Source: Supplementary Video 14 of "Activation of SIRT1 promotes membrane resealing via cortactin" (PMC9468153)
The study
The authors injure the plasma membrane of cultured cells and isolated mouse muscle fibres with a laser and film what follows, testing whether the deacetylase SIRT1, drugs acting on it, and the actin-binding protein cortactin have a role in membrane repair.

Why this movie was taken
It belongs to a set (Videos 13-16) testing SIRT1 inhibition or knockdown. From the order of the set, this is most likely a C2C12 mouse myoblast treated with the SIRT1 inhibitor Ex527 (30 µM, 12 h); the treatment is not printed in the frames, so this is inferred. Green is actin-GFP, reporting actin. One confocal panel shows part of a cell, with dark background above its edge. A 405 nm laser irradiated a 1 µm × 1 µm area at the cell edge, repeated 15 times over about 20 s. The white box is not explained; it probably frames the injury region. The methods give images every 5 s before and after injury, with extra images possible during irradiation; no clock or scale bar is visible in the frames supplied.

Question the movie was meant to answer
How does the actin-GFP signal at and around the injured edge behave over time after laser injury in a cell given this treatment?

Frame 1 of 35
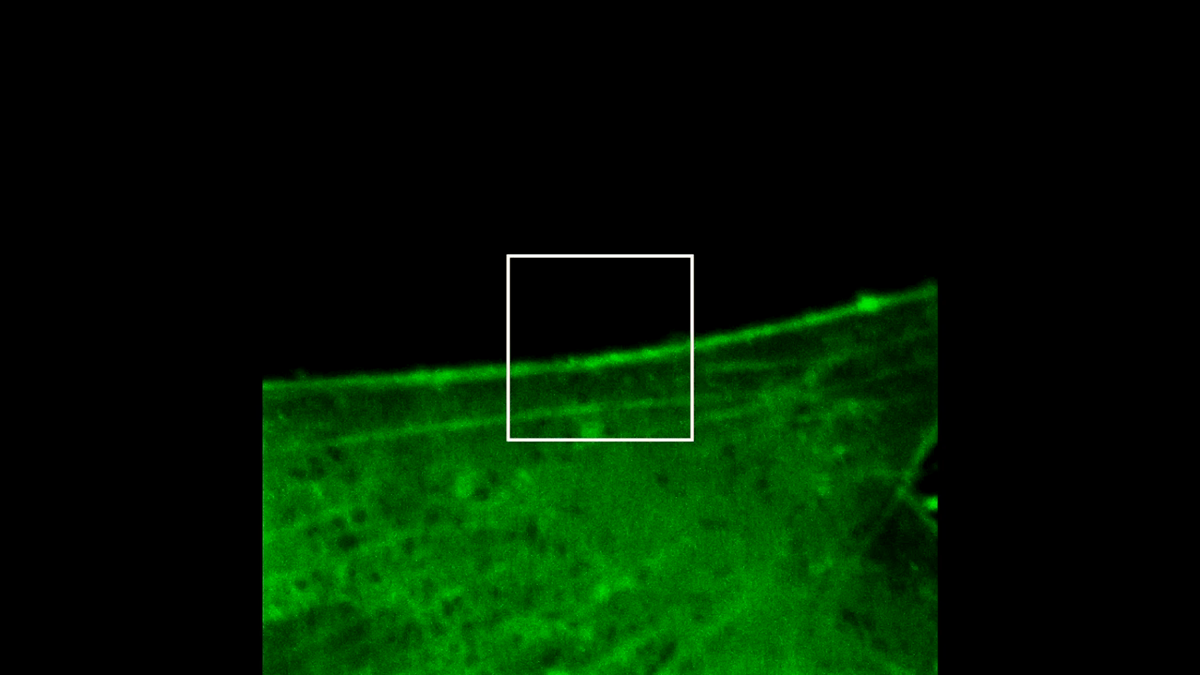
The myoblast holds actin in two exchanging forms, monomers dissolved in the cytoplasm and filaments built into cables and cortex, and actin-GFP reports both. Along its free margin the cell has gathered filaments into a thin, continuous, gently curved band, probably a contractile bundle under tension just beneath the plasma membrane. A second, fainter cable, most likely a stress fibre, runs nearly parallel deeper in. The haze between them is probably mostly monomer and fine meshwork, and the small dark spots are probably vesicles or other organelles that exclude actin.

A laser will damage the membrane at this edge, probably within the boxed segment. In other cells, calcium entering through such a hole loosens the local cortex and triggers vesicle fusion, and new actin then assembles around the wound to help close it. SIRT1 deacetylates cortactin, which promotes branched actin assembly, so if this cell received Ex527, as inferred, the test is whether actin still builds up at the injury.

For now the cell looks uninjured: the edge band is unbroken through the box, with no gap, bleb or actin cap. The bright knot farther along the edge and the small patch beneath the inner cable are already present, so neither should later be counted as a wound response.

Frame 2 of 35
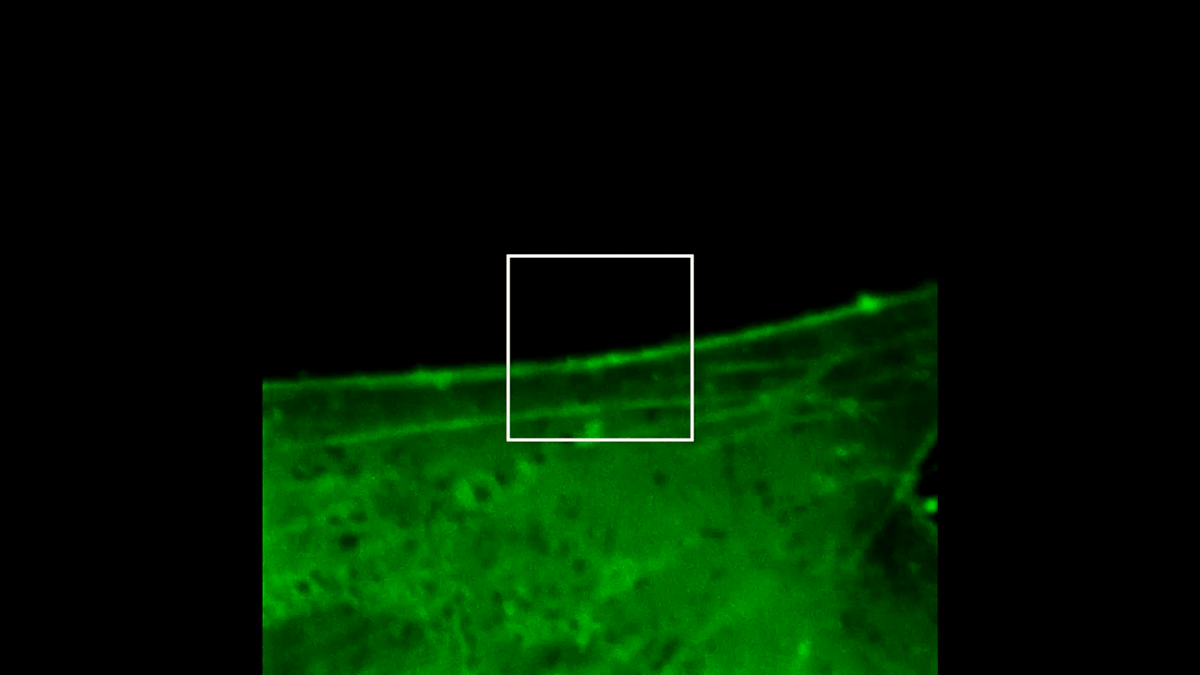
The myoblast still shows no sign of a wound: its edge band runs unbroken through the box, with no bleb, gap or new actin gathering, and the deeper cable keeps its course. Both bundles hold position, as expected of filaments crosslinked and anchored under tension, even though individual actin subunits within them probably keep exchanging.

The band is nevertheless about a sixth dimmer all along the margin, while the deep cytoplasm keeps its brightness and the oblique streaks near the nucleus and deep in the cell are fading. Those streaks are probably stress fibres on the basal side, so the imaged plane may be rising through the cell, which would cost the thin margin most. The fading precedes any wound.

The deeper cytoplasm is less fixed: dark, actin-excluding spots and the brighter patches between them change position or outline as organelles move and the loose meshwork remodels. One round body below the inner cable now stands out with actin beside it and partly around it, probably a vesicle with an incomplete coat. This scattered activity is not centred on the box, so it is the cell's baseline rather than a repair response.

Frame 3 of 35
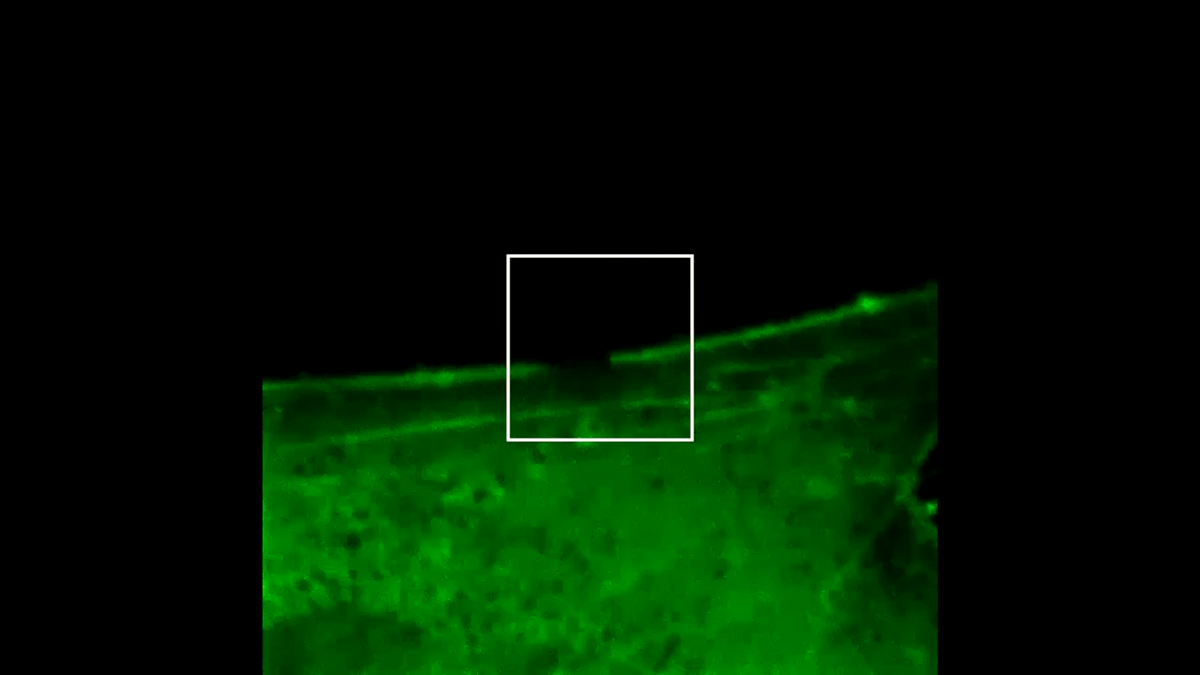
The laser has now hit the myoblast's edge: the actin band has lost its signal over a short stretch inside the box, and the cytoplasm just beneath is darker too. The inner cable has also faded opposite this gap, so the effect reaches inward from the margin.

Two processes probably overlap here. The 405 nm light can bleach actin-GFP, and the injury can break filaments directly or through calcium entering the cell, which activates severing proteins such as gelsolin in other cells. The band's two stubs still lie along their original line, without obvious recoil or curling. That fits bleaching, or a cut bundle still held by its adhesions and crosslinks, so the gap alone does not prove a membrane hole.

No actin has gathered at the stubs or across the gap. The patch beneath the inner cable has changed shape slightly, but it predates the injury. Any later signal in the gap could be unbleached actin moving in, so repair assembly should show as enrichment above the earlier band.

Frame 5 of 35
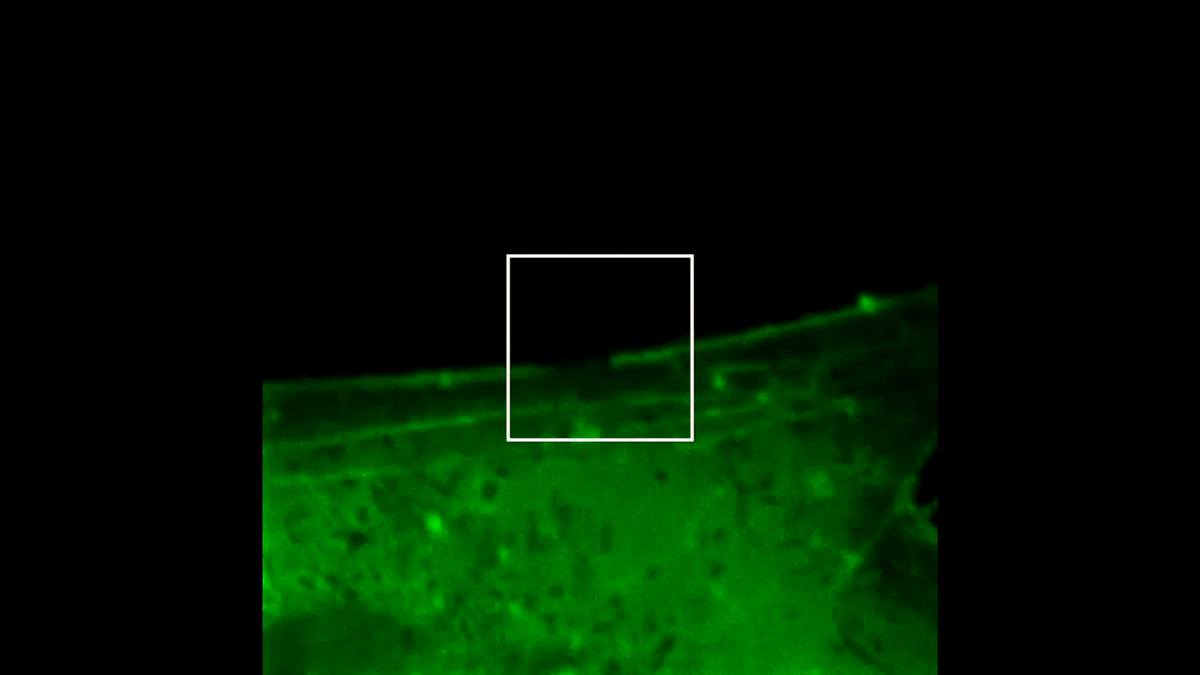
The myoblast has not rebuilt filaments across the injury: the gap in its edge band keeps about the same width, and neither stub has grown, thickened or pulled back. A faint haze now reaches the margin inside the gap, probably unbleached monomer diffusing in from the cytoplasm. Crosslinked filaments exchange subunits more slowly, so dim haze with sharp stubs fits bleached or severed filaments rather than repair assembly. Irradiation may still be under way, which would keep bleaching whatever arrives.

The surviving edge band has dimmed on both sides, even away from the box. Filament loss could do this, but so could imaging bleaching or a slight focus shift, which the clearer third cable deeper in the cell also suggests.

Compact actin spots have brightened just beside the box and far from it in the deeper cytoplasm, the latter staying in place once it appeared. They may be actin-coated vesicles or small branched clusters. Their scatter does not yet link them to the wound.

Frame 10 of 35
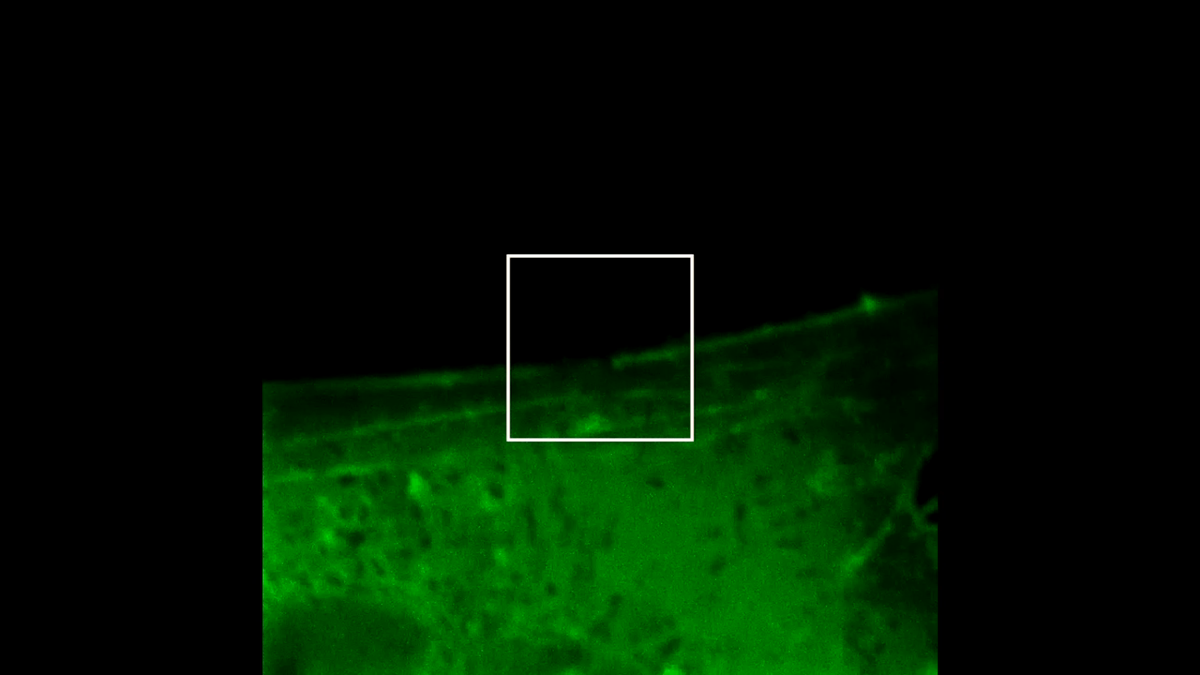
The myoblast still has not rebuilt its edge band, but actin is returning just beneath the gap. A faint, narrow tuft now rises from the inner cable toward the injury; its signal regains the pre-injury level by about frame 8 and holds, while the same layer beneath the uninjured margin keeps dimming. Inflow of unbleached monomer would explain recovery toward the level of the neighbours, but not beyond it, so filaments may be assembling here, although a small fold or local thickening could look alike.

The gap itself stays about as wide, with only dim haze and no actin cap or thickened rim. The stub on the thinly spread side keeps a sharp end with little retraction, so crosslinks and adhesions probably still hold it. The band keeps dimming on both sides well beyond the box, which fits imaging bleaching or focus drift as well as slow filament loss. The pre-existing patch under the inner cable has broadened and shifted slightly marginward.

The bright deep cluster has left its site, briefly elongating with a tail and travelling toward the margin, but not toward the injury. Actin-driven vesicle movement is possible, as is cluster remodelling. The spot beside the box has faded, so it was transient.

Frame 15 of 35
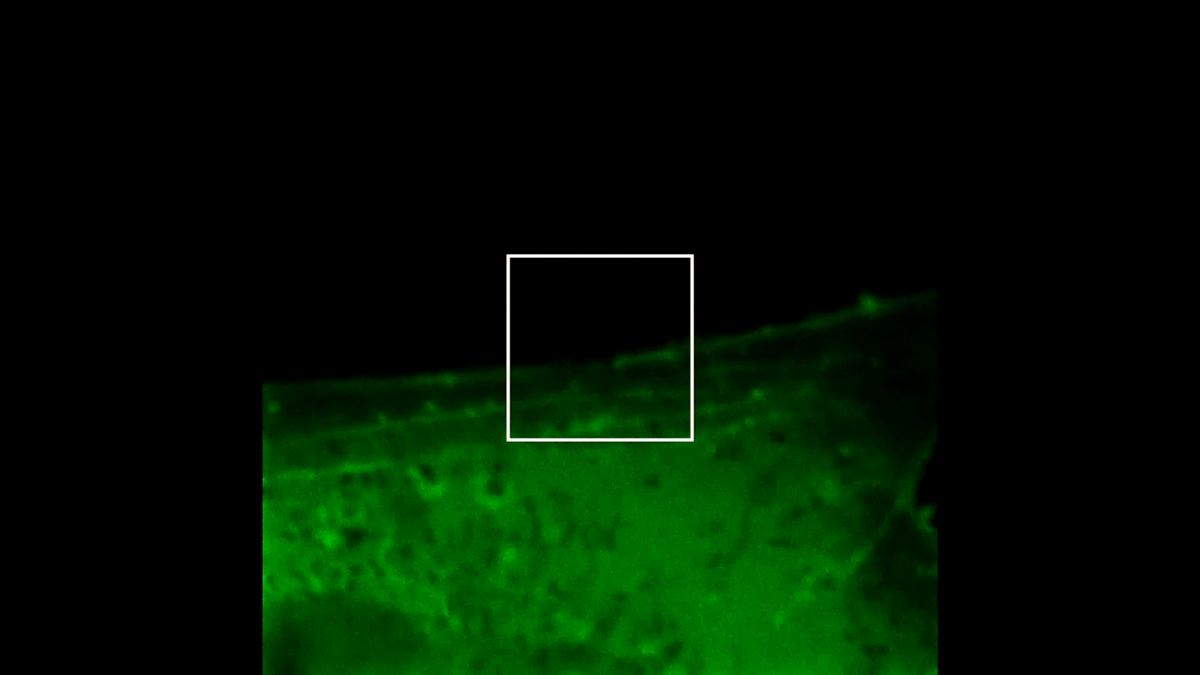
The myoblast still has not repaired its edge band: the gap keeps about its width with faint haze, no actin cap forms, and the sharp stub stays in place. Beneath the gap, the narrow tuft holds most of its regained signal while the surrounding layer dims, so a little actin is retained close to the wound without reaching the margin or exceeding its pre-injury level. The surviving band keeps dimming on both sides, so it seems to offer no local supply of new filaments. The patch beneath the inner cable has thinned into a fainter streak along that cable, which argues against its being recruited to the wound.

Deeper in, the cluster that had been moving toward the margin loses its compact brightness, and a dark round body partly cupped by actin then appears at its site. The cup also becomes clearer around its neighbour, the round body that was already partly surrounded by actin before the injury. These are probably vesicles, perhaps macropinosomes, with actin assembling on one side, although a focus shift could expose existing cups.

Small actin puncta have emerged along the inner cable away from the gap and persist. They could be endocytic patches or cable nodes.

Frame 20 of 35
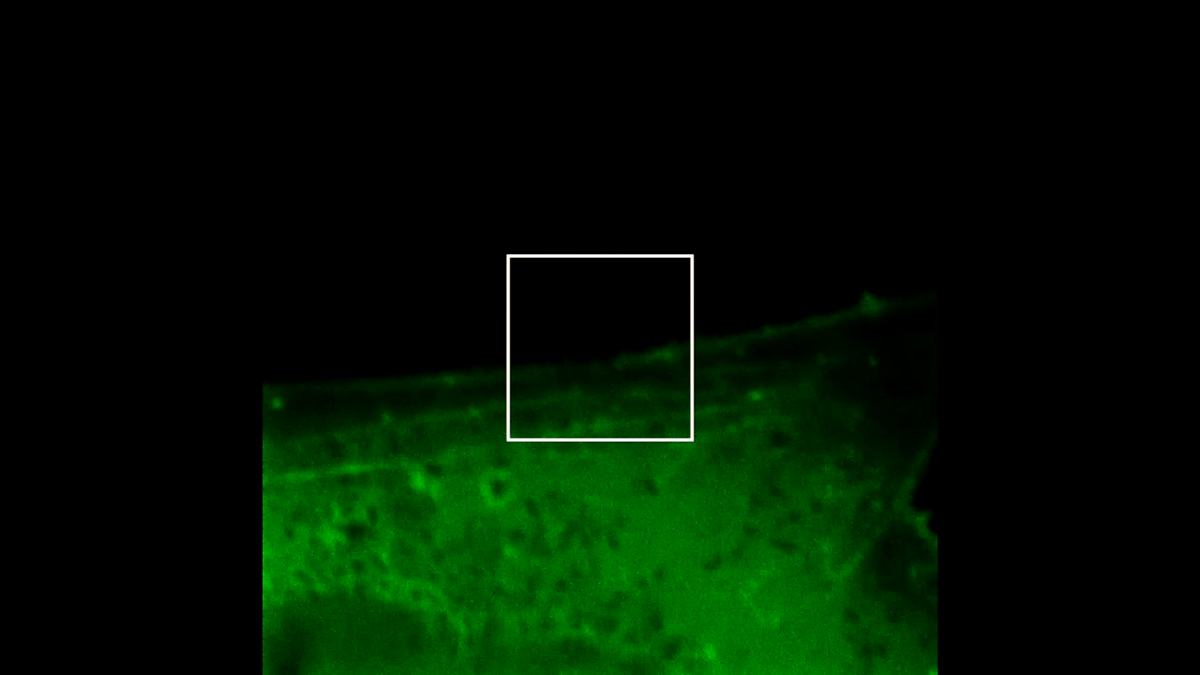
The myoblast still builds no actin across the injury, yet it keeps assembling actin around internal bodies. The gap in the edge band holds only dim haze, and the faint tuft beneath it now fades by about a fifth, so the early local recovery is not developing into a repair patch. The stub on the thinly spread side stays in place but fades and blurs, and the streak beneath the inner cable does not grow toward the margin.

Deeper in, actin closes from a cup into a ring around the round body that was present before the injury, and the ring then persists. Actin probably polymerises around the whole vesicle surface, although a small focus change could reveal a complete coat. The neighbouring cup becomes a two-lobed clump on the inner side of its dark body, which now lies closer to the third cable. Actin may be pushing it, but the coat could also be collapsing.

Far from the wound, another cluster brightens, stretches into a curved streak and fades within a few frames. The cell can therefore still remodel actin quickly; what is missing is a rebuilt edge. Without a control cell here, that cannot be assigned to SIRT1 inhibition.

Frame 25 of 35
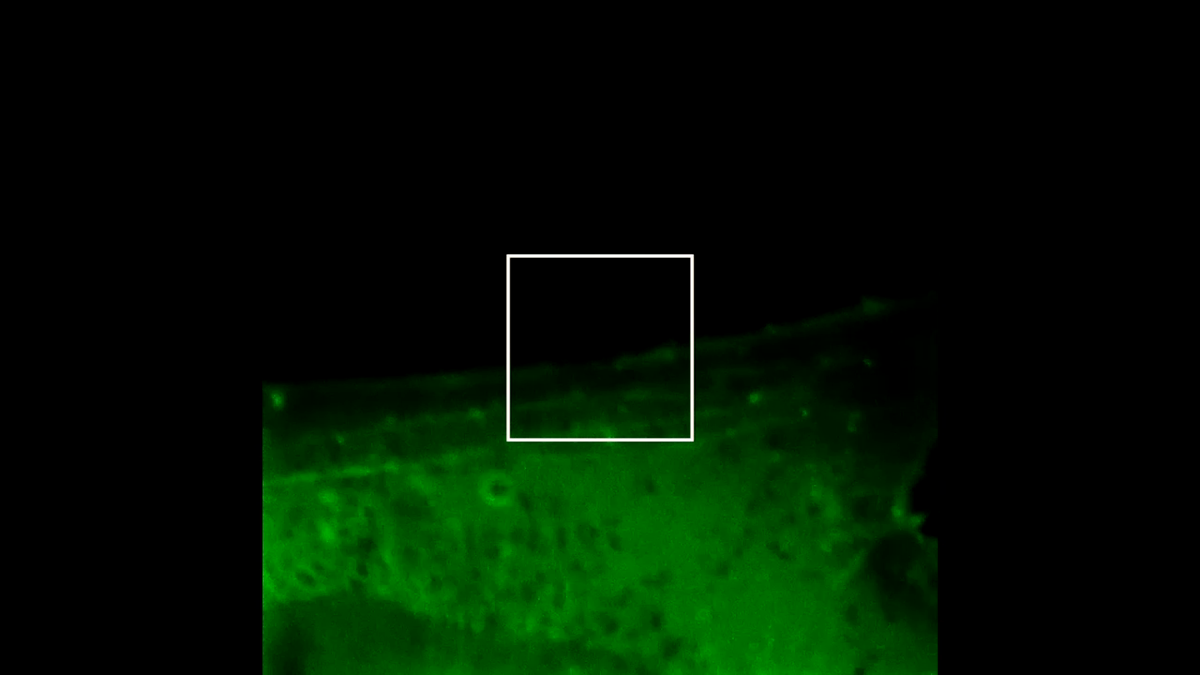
The myoblast is dismantling one of its internal actin coats while keeping another, and the injured edge still gains nothing. The two-lobed clump near the third cable spreads and fades step by step as its dark body is lost from view. Its filaments probably depolymerised once the vesicle fused, shrank or moved on, although the body could also have left the focal plane. The neighbouring ring persists; its dark lumen looks narrower only at the end, too briefly to call shrinkage.

Beneath the inner cable, the streak I described as weakening gathers into a small spot that shifts slightly inward, away from the gap, which further argues against recruitment to the wound. Meanwhile actin brightens at the concave margin on the far side of the cell, and a small new punctum appears in the thin region, so assembly remains possible elsewhere.

The gap keeps its width and dim haze, with no cap. The edge band fades further, including its distant knot, so bleaching or defocus probably contributes.

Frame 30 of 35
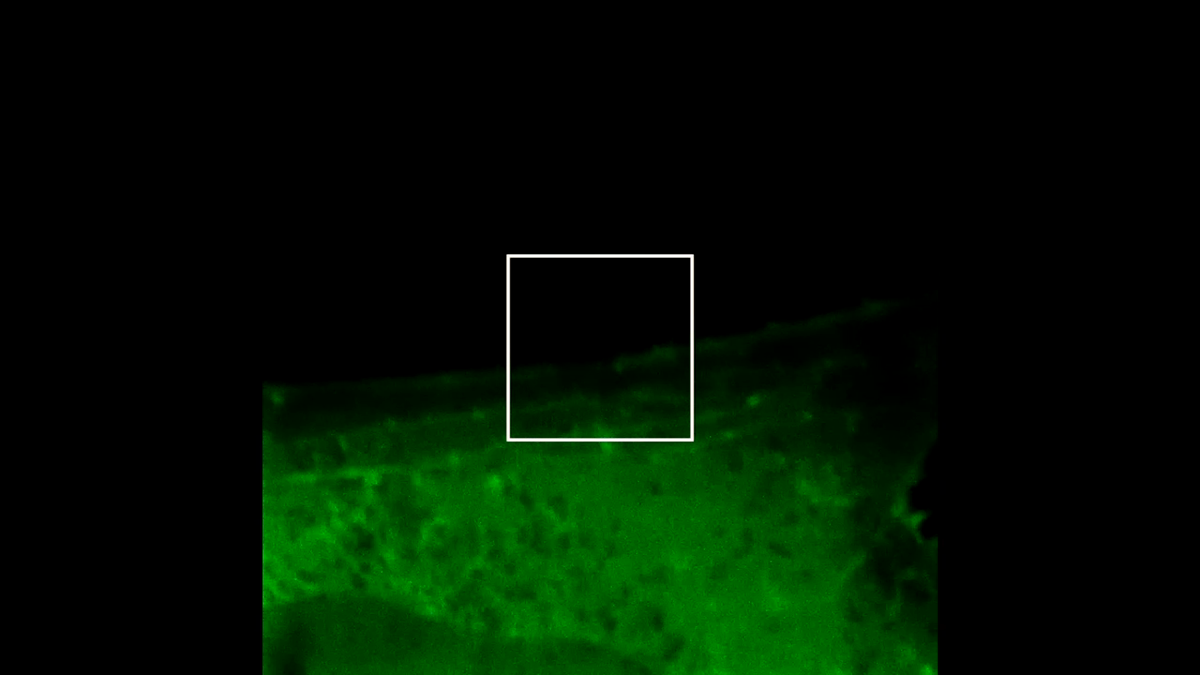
The myoblast has now dismantled its last clear actin ring, while the injured edge still shows no assembly. The ring first opens on the side facing away from the third cable's free end and its dark lumen disappears, leaving a one-sided crescent that condenses into a compact clump and stays. Actin probably depolymerised unevenly as the vesicle shrank, fused or slipped out, as with the neighbouring coat; the body may also have left the focal plane. Another cluster brightens briefly beside a dark body deeper in, then spreads out.

The third cable also loses its smooth continuity and looks fainter and knotted, while dark organelles appear on its marginward side. The bundle may be partly disassembling, but the sharper mottling of the cytoplasm nearby suggests that focus has shifted too.

Beneath the gap, the small patch broadens and brightens, then condenses slightly farther inward, so it remodels without moving toward the wound. The gap keeps its width, dim haze and surviving stub, with no cap.

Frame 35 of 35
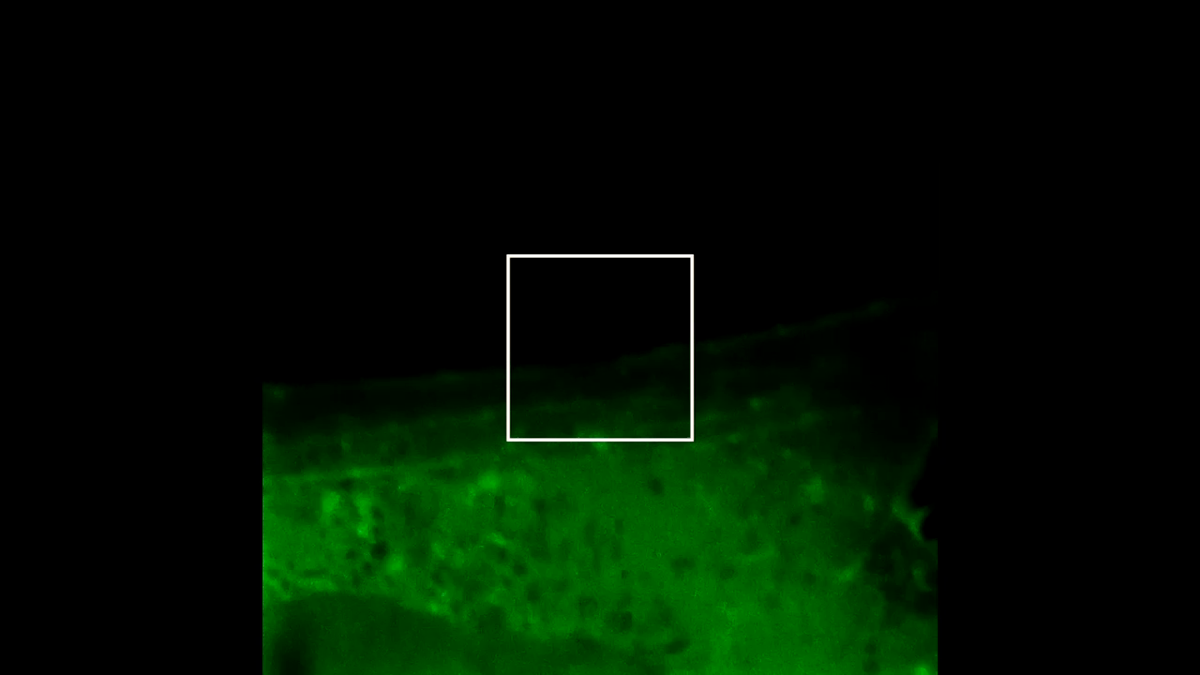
The myoblast ends the movie without rebuilding its edge band, while actin keeps turning over deeper in the cytoplasm. The gap holds only dim haze, the stub beside it has blurred into the faint band, and the earlier tuft beneath the gap is no longer distinct. The patch beneath the inner cable stays bright, nearly disappears for one frame and returns more weakly; the whole field changes appearance at the same moment, so this flicker is probably focus rather than actin turnover.

The smooth dark region, probably the nucleus, occupies more of the view than before, which fits an imaging plane passing through a thicker part of the cell and helps explain why the thin margin has become so dim. Near it, a new actin cluster appears beside a dark body and broadens. Other clusters below the third cable form an elongated clump, and the former ring's remnant spreads and returns as a looser patch. These are probably small branched networks on vesicles. The third cable is traceable as a smooth line again, so its earlier knotted look was more likely focus than disassembly.

The unrepaired band fits impaired local assembly under SIRT1 inhibition, but bleaching, loss of focus at the margin or weak injury could also explain it. Actin-GFP cannot show whether the membrane resealed.

